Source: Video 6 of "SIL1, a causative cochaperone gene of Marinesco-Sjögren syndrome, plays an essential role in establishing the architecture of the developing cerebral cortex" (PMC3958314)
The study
SIL1, mutated in Marinesco-Sjögren syndrome, regulates the endoplasmic reticulum chaperone HSPA5. The authors silence SIL1 in newborn cortical neurons of mouse embryos and examine their shape and movement.

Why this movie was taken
It belongs to a live-imaging set comparing control and SIL1-knockdown neurons. At E14, ventricular zone progenitors were electroporated in utero with pCAG-EGFP plus either empty pSUPER vector or the knockdown vector pSUPER-mSIL1#1; this file is most likely knockdown, but no label says so. Green is EGFP, filling electroporated cells. Coronal slices, 200 µm thick, were cut at E16 and imaged by confocal microscopy, with a merged stack every 15 min for about 24 h. Single panel, no printed clock or scale bar. A white arrowhead marks one cell; the paper does not explain it for this file. Tissue layers are not labelled.

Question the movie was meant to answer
How do the shape, processes and position of the marked neuron change over time?

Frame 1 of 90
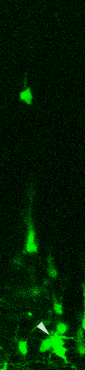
Newborn projection neurons are migrating through a slice of embryonic cortex, two days after their progenitors in the ventricular zone took up the EGFP plasmid. Normally such neurons pause as multipolar cells in the subventricular and lower intermediate zones, extending and retracting several processes. They then become bipolar and climb radial glial fibres toward the pia: the leading process extends, and the nucleus follows in jumps pulled by the cytoskeleton. The membrane and adhesion proteins this requires are folded in the endoplasmic reticulum, where SIL1 triggers nucleotide exchange on HSPA5 so that it can release its clients. The experiment asks whether neurons probably lacking SIL1 still change shape and advance; EGFP reports cell shape, not SIL1 level.

The labelled neurons span several stages. One mid-field cell is already bipolar, with a tapered soma and a long leading process that sets the probable pial direction; another, far ahead, carries a short, thin process the same way. Most remain crowded deep, probably in the multipolar zone. The arrowed neuron sits there in a bright cluster with processes pointing sideways and obliquely, which suggests a multipolar state, although overlapping neighbours in the merged stack could contribute some of them. A single frame cannot show whether it is stalled.

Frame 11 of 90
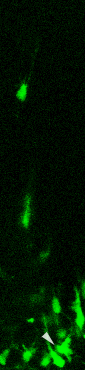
Over about 2.5 hours the arrowed neuron remodels its processes without advancing toward the pia. Its long sideways process shortens, thickens and curves upward, then cytoplasm, perhaps with the nucleus, shifts into that side. By the end its lobed body has largely separated from a brighter neighbour below, so some processes I attributed to it earlier may have belonged to that cell. Extending and swapping processes like this is typical multipolar behaviour, probably driven by actin and microtubule turnover, and does not yet indicate a defect.

The bipolar neuron ahead shows that migration works in this slice: its soma advances in steps, most clearly about midway, then nearly pauses. This fits saltatory locomotion, in which the nucleus is pulled into the leading process. The most advanced neuron barely moves its soma but elongates, and a long leading process becomes visible. Without a label or SIL1 signal, the difference between cells could reflect stage rather than knockdown.

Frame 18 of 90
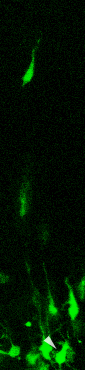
The arrowed neuron is testing a pial-directed process without committing to it. Over about 1.75 hours it sends up a thin process, withdraws most of it, pushes out a thicker one, then loses that too, ending as a lobed cell with short fine protrusions and a soma that has not advanced. The cytoskeleton can clearly still drive outgrowth; what is missing so far is stabilisation of one process, perhaps through adhesion or polarised microtubules. That could be a SIL1-dependent step, but normal multipolar cells also behave this way.

Its neighbours are more committed. The adjacent cell extends a process toward the pia over the first half hour or more and then keeps it while its soma barely moves; by the end a second, parallel strand rises beside it, from this cell or an overlapping one. The neuron above also shows a longer leading process. The most advanced neuron goes further: its leading process thickens, its soma tapers into it, then moves forward by roughly one soma length, as expected when the nucleus follows the leading process. The bipolar cell behind it pauses midway but gains almost as much, while dimming as it probably leaves focus.

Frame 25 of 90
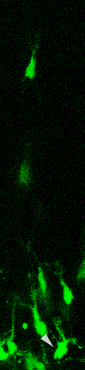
The neuron beside the arrowed cell now converts its leading process into movement. For the first hour its soma barely shifts; then the base of the process swells, the rounded cell body moves into it, and by the end one tapered soma sits clearly closer to the pia. This looks like nucleokinesis, probably with microtubule motors pulling the nucleus and actomyosin pushing from behind. The two parallel strands rising from this spot run together as the soma moves, so this cell may have resolved two processes into one.

The arrowed neuron rebuilds a pial-directed process at once and keeps it throughout, although its length and branched tip keep changing and side processes remain. That is more persistent than before, and its soma edges pialward by about half a soma length, judged against an immobile bright bead nearby. It nevertheless remains multipolar.

Farther ahead, the two neurons above the cluster advance, one withdrawing a side branch, and the dim bipolar cell keeps climbing. The most advanced neuron moves only slightly while its leading tip forks repeatedly, probably sampling routes or adhesion sites.

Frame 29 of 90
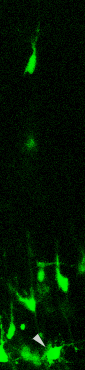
The arrowed neuron loses the pial-directed process that had looked more persistent. Within 15 minutes the process shrinks to a stub, and by half an hour it is gone. The cell keeps a side process and ends with fine protrusions, and its soma slides sideways by about 0.4 soma length, slipping slightly deeper rather than toward the pia. Sideways and erratic movement is typical of multipolar neurons [PMC4231986]. Repeated outgrowth followed by collapse suggests that stabilisation, not extension, is limiting, although normal multipolar cells can also do this.

The neighbour that began nucleokinesis keeps climbing. Its body narrows, clears its old site and leaves a thin trailing process. Its side branch then thickens and the soma broadens into the fork, perhaps as cytoplasm, or the nucleus, is drawn between two competing leading branches.

A second deep neuron moves its soma into a long pre-existing process within the first half hour, leaves the cluster as a spindle, then pauses. The dim cell also jumps, mostly midway, then slows. Saltatory movement therefore works here, even if these cells carry the knockdown.

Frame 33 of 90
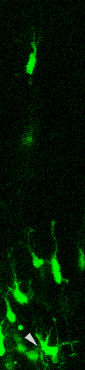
The arrowed neuron rebuilds its arbor within the hour after losing its pial-directed process. Thin curved processes appear first, several thicken, and it ends star-shaped, with at least two processes pointing toward the pia plus a branched sideways one. Its soma has not advanced. Outgrowth is clearly vigorous; what it still lacks is one dominant process, whether because SIL1 is reduced or because it is still in a normal multipolar stage.

The forked neighbour resolves its competition: the upright branch disappears within 15 minutes, and the soma shifts into the oblique one, leaving mainly a single leading process. Part of that upright strand may have belonged to the small neuron above, whose leading process follows a similar path.

That small neuron shows probable nucleokinesis, its cell body filling a swelling ahead of it as its sideways process thins. The deep spindle ends its pause similarly: the process base swells, then the rear pulls in. The most advanced neuron barely moves.

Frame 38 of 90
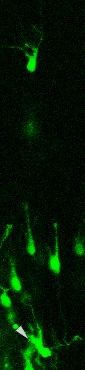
The arrowed neuron keeps reorganising its pial side without moving its soma. Over this 75 minutes, thin upward processes extend, shorten and thicken within single 15-minute steps; it ends with one stronger pial-directed process and a body stretched obliquely toward it. This could be the start of polarisation, but earlier processes also looked promising and collapsed.

The larger of the two neurons leading the lower group shows that a leading process can be rebuilt during migration: it shortens while the soma rounds up, then regrows within half an hour. A long thin trailing process, possibly the nascent axon, runs back from this cell to the arrowed one, so part of the sideways arbor I assigned to the arrowed neuron may be its.

The small neuron beside it swings into line with its leading process, then its soma advances, as in nucleokinesis; two neurons behind it also climb. The most advanced neuron instead stops, rounding its soma and spreading several leading branches, perhaps exploring adhesion sites.

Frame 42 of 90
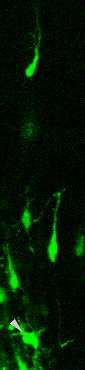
The arrowed neuron again fails to hold a leading process. It first looks close to polarising, its body tapering into one long pial-directed process, but within the next 15 minutes that process collapses and the stretched body rounds up into its pial end, a shift of less than a soma length. It then sends up three thin processes at once and loses most of their length by the end, remaining multipolar. Outgrowth is fast but unstable, which fits weak adhesion or microtubule support, though not specifically SIL1 loss. The branched sideways segment now appears joined to the larger neuron's trailing process, strengthening my doubt that it was the arrowed cell's.

The other neurons do consolidate. The small one advances fastest, most sharply in the third quarter-hour, leaving a thin trailing process while its leading end branches. The larger one lengthens its leading process, then its soma narrows and follows. The most advanced neuron withdraws its side branches and becomes bipolar again without advancing its soma, suggesting that it is repolarising before any new jump.

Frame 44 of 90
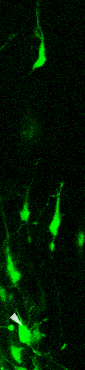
The arrowed neuron extends a long, curved pial-directed process within 15 minutes, then loses most of it in the next 15, while its stretched body becomes compact again with no clear advance. Leading-process stabilisation still fails. A dimmer, star-shaped body now separates beside it, probably an overlapping neighbour, so some fine protrusions I assigned to the arrowed cell may not be its own. The cell below moves its soma closer.

The larger migrating neuron shows the clearest nucleokinesis. Its soma narrows and shifts slightly at first, then jumps forward by about one soma length, leaving a bead of cytoplasm on a thin trailing neck. The nucleus has probably been pulled ahead faster than the rear could empty.

The most advanced neuron resumes movement after becoming bipolar: its soma moves into the leading-process base, mostly in the second step, and its rear tapers. This supports repolarisation preceding a jump. The small neuron, by contrast, slows and rounds up, its soma pausing as its leading process reaches farther.

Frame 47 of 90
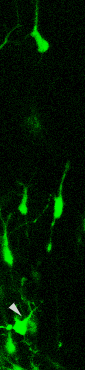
The arrowed neuron now partly stabilises a process. A long pial-directed process appears within 15 minutes and, rather than collapsing, thickens at its base over the next half hour while its outer part shortens and splits into fine branches. The soma turns angular, keeps another short upward process and reaches sideways to a round bead. That bead has stood there, immobile, since the first frame, so it is probably debris or a cell fragment that this neuron has drifted up to, not one of its varicosities. The soma shifts pialward by nearly half a soma length; the cell remains multipolar, and outgrowth still disperses among competing processes.

The larger migrating neuron advances by roughly one soma length or slightly more while its leading process lengthens and its side branch fades. Its trailing bead stays put as the neck stretches, suggesting cytoplasm left in a nascent axon rather than a rear yet to catch up. The neighbour that earlier had a forked leading process also climbs, by nearly a soma length.

The most advanced neuron fills the forked base of its leading process, forming a swelling ahead of the soma; its tail then retracts as the rear rounds up and advances, as when actomyosin contracts behind the nucleus.

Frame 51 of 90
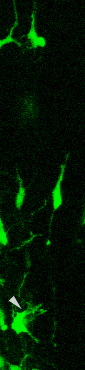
The arrowed neuron comes closest yet to keeping a leading process, then disperses it. For 45 minutes the oblique pial-directed trunk thickens and the soma stretches into it, while its tip forks and a long sideways branch appears. In the last 15 minutes the trunk breaks up into splayed branches and the soma rounds back, with little net advance. A process on the deep side thickens and lengthens meanwhile, so growth is probably being redistributed rather than lost, still multipolar behaviour. The arrowed cell detaches from the immobile bead, and the neighbour below climbs past both.

The once-forked neighbour jumps in the first quarter-hour, its soma shortening and broadening, then slows near the edge of the field. The larger migrating neuron absorbs its side branch and creeps forward; its leading tip extends, then partly retracts. The most advanced neuron keeps swelling at the leading-process base, but its rounded lobe, perhaps holding the nucleus, swings sideways rather than following, so nucleokinesis appears incomplete.

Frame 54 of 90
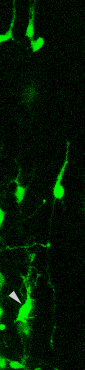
The arrowed neuron now looks close to bipolar and begins to carry its soma with it. Within 15 minutes it sends up a new thin pial-directed process while its deep-side process is at its longest. That trunk then thickens as the sideways and deep branches shrink, and in the last 15 minutes the broad-based soma becomes a spindle and shifts perhaps half a soma length toward the pia. Growth is probably being concentrated into one process, with the cytoskeleton drawing the soma in, but its tip is still branched and earlier polarisation reversed. The dim body left below is probably an overlapping neighbour.

The larger migrating neuron rounds its soma and creeps forward as its leading process first extends, suggesting a pause between jumps. Its thin, beaded trailing process persists, consistent with a nascent axon.

In the most advanced neuron, the tapered swelling moves ahead while the rounded lobe drops back until only a thin bridge joins them. This probably shows a leading-process swelling pulling ahead of a lagging nucleus, although two overlapping cells are not excluded.

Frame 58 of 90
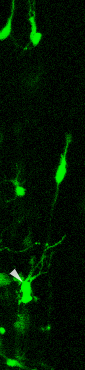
The arrowed neuron now makes its clearest attempt at nucleokinesis. Its pial trunk first splays into several branches while the spindle-shaped soma moves up a little; it then holds still as one oblique branch thickens and lengthens and a swelling forms at its base, separated from the rounded soma by a slight neck. In the last 15 minutes the body fills this swelling and the rear contracts, an advance of over half a soma length, bringing the gain over the hour to just over one. In migrating neurons such a swelling receives the centrosome before the nucleus follows [PMC8353494]; here the nucleus is unlabelled. Earlier polarisation attempts reversed, and the leading process again ends as several thin branches, so movement has begun before one process fully dominates.

The larger migrating neuron ends its pause: its soma stays rounded for half an hour, then jumps forward by about a soma length and slows as a spindle. The small neuron instead rounds up without advancing. In the most advanced neuron, the rounded lobe rejoins the tapered base, which thins; this favours one cell whose nucleus lags over two overlapping ones.

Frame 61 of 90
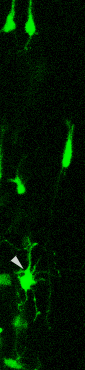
The arrowed neuron extends its nucleokinesis by a further half soma length or so, then becomes multipolar again. In the first 15 minutes its rear contracts and the stretched body rounds up, probably through actomyosin, which gives most of this advance; it then only creeps. The oblique branches shrink while a new upright process appears and, by the end, forms the dominant pial trunk with a forked tip. Short side processes and at least one longer deep process emerge too, so the cell has replaced its leading process rather than committed to the earlier one.

The larger migrating neuron advances in the first two steps, then slows, its leading end forked and its trailing process thinning from view. In the most advanced neuron, the rounded lobe merges into the tapered base in the last step, leaving one teardrop soma: a single cell completing a delayed nucleokinesis. The small neuron stays nearly still, but its soma finally stretches toward its branched process base.

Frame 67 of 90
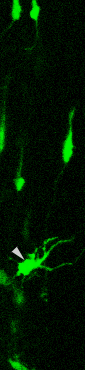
The arrowed neuron makes another substantial advance by switching leading processes. Within 15 minutes its soma narrows into a thick pial trunk, which then reaches out obliquely; over the next half hour this trunk thins and breaks down to a curl while a side branch lengthens and thickens. The base of that branch swells, and in the last half hour the soma stretches into it, ending perhaps three-quarters of a soma length closer to the pia. Probably the nucleus and cytoskeletal pulling reorient toward the new branch, but its end splits into several long processes. The soma can therefore move; sustained polarity is what remains missing, with or without SIL1 loss.

The small neuron resolves its forked end into one upright leading process, barely moving its soma. The larger neuron creeps, and its trailing process briefly thickens, so its earlier fading was not permanent loss. One of the two foremost neurons clears its rear within 15 minutes midway, keeping a thin trailing process, consistent with nucleokinesis.

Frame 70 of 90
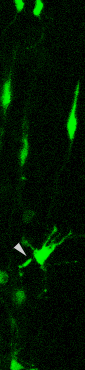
The arrowed neuron completes its clearest nucleokinesis yet. In the first 15 minutes its body fills the base of the oblique branch and becomes an elongated bar; in the next, the front broadens as the rear narrows to a tail. In the last step the tail empties, leaving a compact soma nearly a soma length ahead, though displaced sideways as much as toward the pia. Probably the nucleus was pulled into the branch base while actomyosin squeezed the rear. A rod of cytoplasm stays behind, joined by a neck too thin to see or pinched off. Several leading branches, plus side and deep processes, persist, so a dominant leading process is not strictly needed for one jump, which tempers my emphasis on stabilisation as the limiting step.

The small neuron ends its pause with a similar jump in the second step, leaving a stationary bead. The larger neuron climbs more evenly behind a straightening, lengthening leading process.

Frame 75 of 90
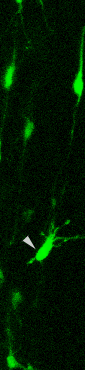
The arrowed neuron consolidates after its jump, coming close to bipolar with little further advance. For the first 45 minutes its soma hardly moves while the upright branch lengthens and the sideways and deep processes on its rear side withdraw. The body then narrows into a spindle and edges toward the pia, by perhaps a quarter of a soma length in all. The rod left behind becomes visibly joined to the soma and is drawn closer in the last half hour, so it was not pinched off; its cytoplasm is probably being reclaimed. The upright branch, however, thins and shrinks by the end, and a long lateral branch still competes at the front.

The larger neuron climbs about two soma lengths, almost steadily, as its leading process lengthens ahead and a beaded trailing process thins behind. Extension and nuclear translocation appear well coupled here. The small neuron completes its jump over the first half hour, gaining about one soma length, then rounds up midway and only creeps on, while one foremost neuron leaves view, trailing a long process consistent with a nascent axon.

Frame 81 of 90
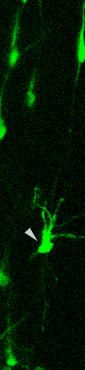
The arrowed neuron exchanges its leading process again instead of building on its bipolar shape, and its soma gains at most a third of a soma length. In the first half hour an oblique branch thickens and lengthens from the tapered body. The soma then rounds up as that branch thins and an upright trunk takes over with a forked tip. By the end, cytoplasm has broadened the trunk's base, perhaps preparing another jump, but several branches and the lateral process remain. At the rear, the remnant draws close, then a thin deep process re-extends for half an hour and shortens again, so that end stays active and is not simply cleared. Polarity turnover persists, whether or not SIL1 is reduced.

The larger neuron advances about two soma lengths at a fairly even pace, ending as a spindle. The small neuron pauses while its leading process becomes visible, then its soma follows, mostly in the last hour. Extension and translocation thus remain coupled in these cells.

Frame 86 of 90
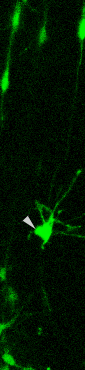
The arrowed neuron carries out the modest jump that the broadened trunk seemed to prepare. For about 45 minutes its body stays a spindle while the trunk thickens and short branches fray from its end; two deep processes sprout and the lateral one thickens. In the last half hour cytoplasm, probably with the nucleus, moves to the front: the soma broadens at the trunk base and the rear narrows to a short tail, and the soma ends half to two-thirds of a soma length farther on. Meanwhile one oblique branch lengthens rapidly to a swollen tip, probably a growth cone, as the deep and lateral processes shrink. One branch now leads in length, but other front branches persist.

The cells ahead are faster. The small neuron climbs about three soma lengths, with its largest step in the second quarter-hour. Two neurons beside it jump in that step too. The arrowed cell does not, and a varicosity on a trailing process among them stays put, so these are real cell movements rather than slice drift. The larger neuron advances and shortens from a spindle, keeping its thin trailing process.

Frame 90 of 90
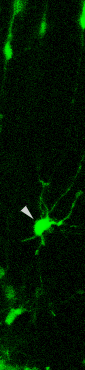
The arrowed neuron ends the movie still multipolar, without building on its last jump. Its oblique branch, the best candidate for a leading process, extends out of view within 15 minutes, then thins over the last half hour without drawing the soma in. The soma stretches obliquely and becomes compact again, with little net advance. Meanwhile an upright process lengthens, then shortens to a forked tip, a lateral branch turns toward the pia with a swollen base, and two deep processes appear at the end. Growth is probably being redistributed among competitors again.

Locomotion still works nearby: one neuron ahead creeps for 45 minutes, then jumps about a soma length. A deep neuron slides into view sideways behind a long process that points across the slice rather than toward the pia; most of that process disappears at the end, as is usual for multipolar movement.

Over the recording, the arrowed cell could extend processes and occasionally move its soma, but never sustained one leading process. That fits impaired polarisation with SIL1 loss, but without a confirmed construct or SIL1 readout, this movie cannot establish it.

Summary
Newborn cortical neurons migrate by building a leading process and then moving the soma, presumably with its nucleus, into it. EGFP fills the cells, so it reports shape but not SIL1. The arrowed neuron stayed multipolar for about 8 h (frames 1–33), repeatedly extending and losing pial-directed processes while its soma shifted mainly sideways. It crept pialward by about one soma length between about 9 and 11.5 h (frames 38–47). From about 12.5 h (frame 51) it moved in jumps, most clearly around 13–14.5 h and 17 h (frames 54–59, 67–70), but kept exchanging leading branches and ended multipolar at 22.25 h. Measured against an immobile bead, later against other stationary spots, it advanced about seven soma lengths from frame 18 to the end, two of them before frame 51; field drift ran the other way early on, so it does not explain the gain. A neighbour that began beside it became bipolar by about 6 h, resolved a forked leading process and covered six to seven soma lengths by frame 51 while the arrowed cell covered two. A larger neuron, which began at a similar depth farther to the side, travelled at least twice as far as the arrowed cell overall, leaving a thin trailing process, probably a nascent axon. The foremost neuron briefly became branched near 9 h, then resumed locomotion. The slice therefore supports migration throughout.

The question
The movie answers the descriptive question fairly clearly for later hours, and only partly early on, when neighbours overlap the marked neuron. It changes from a lobed cell in a cluster (frame 1) to a star-shaped one (frame 33), briefly approaches bipolar shape (frames 54, 75), and ends with several pial, lateral and deep processes (frame 90). Its soma moves pialward slowly at first, then intermittently (frames 38–47, 51–70, 81–86), with sideways shifts. Processes form readily but rarely persist. In a companion recording of the same format, probably the control, the marked neuron also lingered in the crowded zone for about 8 h, but then became bipolar within about an hour and later climbed most of the field. The early multipolar phase is therefore not by itself abnormal; the failure to leave it is the difference. This fits reports that SIL1 depletion gives abnormal shape and delayed migration [PMC7913895], but with one cell per recording, no label for the construct and no SIL1 measurement, the movie cannot show that SIL1 is responsible.

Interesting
First, the arrowed soma jumped while several leading branches persisted (frames 67–70), so nuclear translocation may not require one dominant process. I am fairly sure of the jump, less of the mechanism. Imaging labelled centrosome and nucleus would show whether the centrosome chooses the branch first.

Second, neighbours migrated well while the arrowed cell lagged. This could reflect plasmid dose, birth date or normal stage differences. The contrast is clear, its cause unknown. Staining the same cells for SIL1 after imaging, with birth-dating and an RNAi-resistant SIL1 rescue, would help separate these.

Third, migrating neurons left beads on thin trailing processes (frames 44–51), whereas the arrowed cell drew its rear remnant back toward the soma (frames 70–77), although a thin process later regrew there. The rear may become an axon in one case and be reclaimed in the other. I am moderately sure of the difference, but overlap is possible. Axonal markers, sparse labelling and faster imaging could test it.

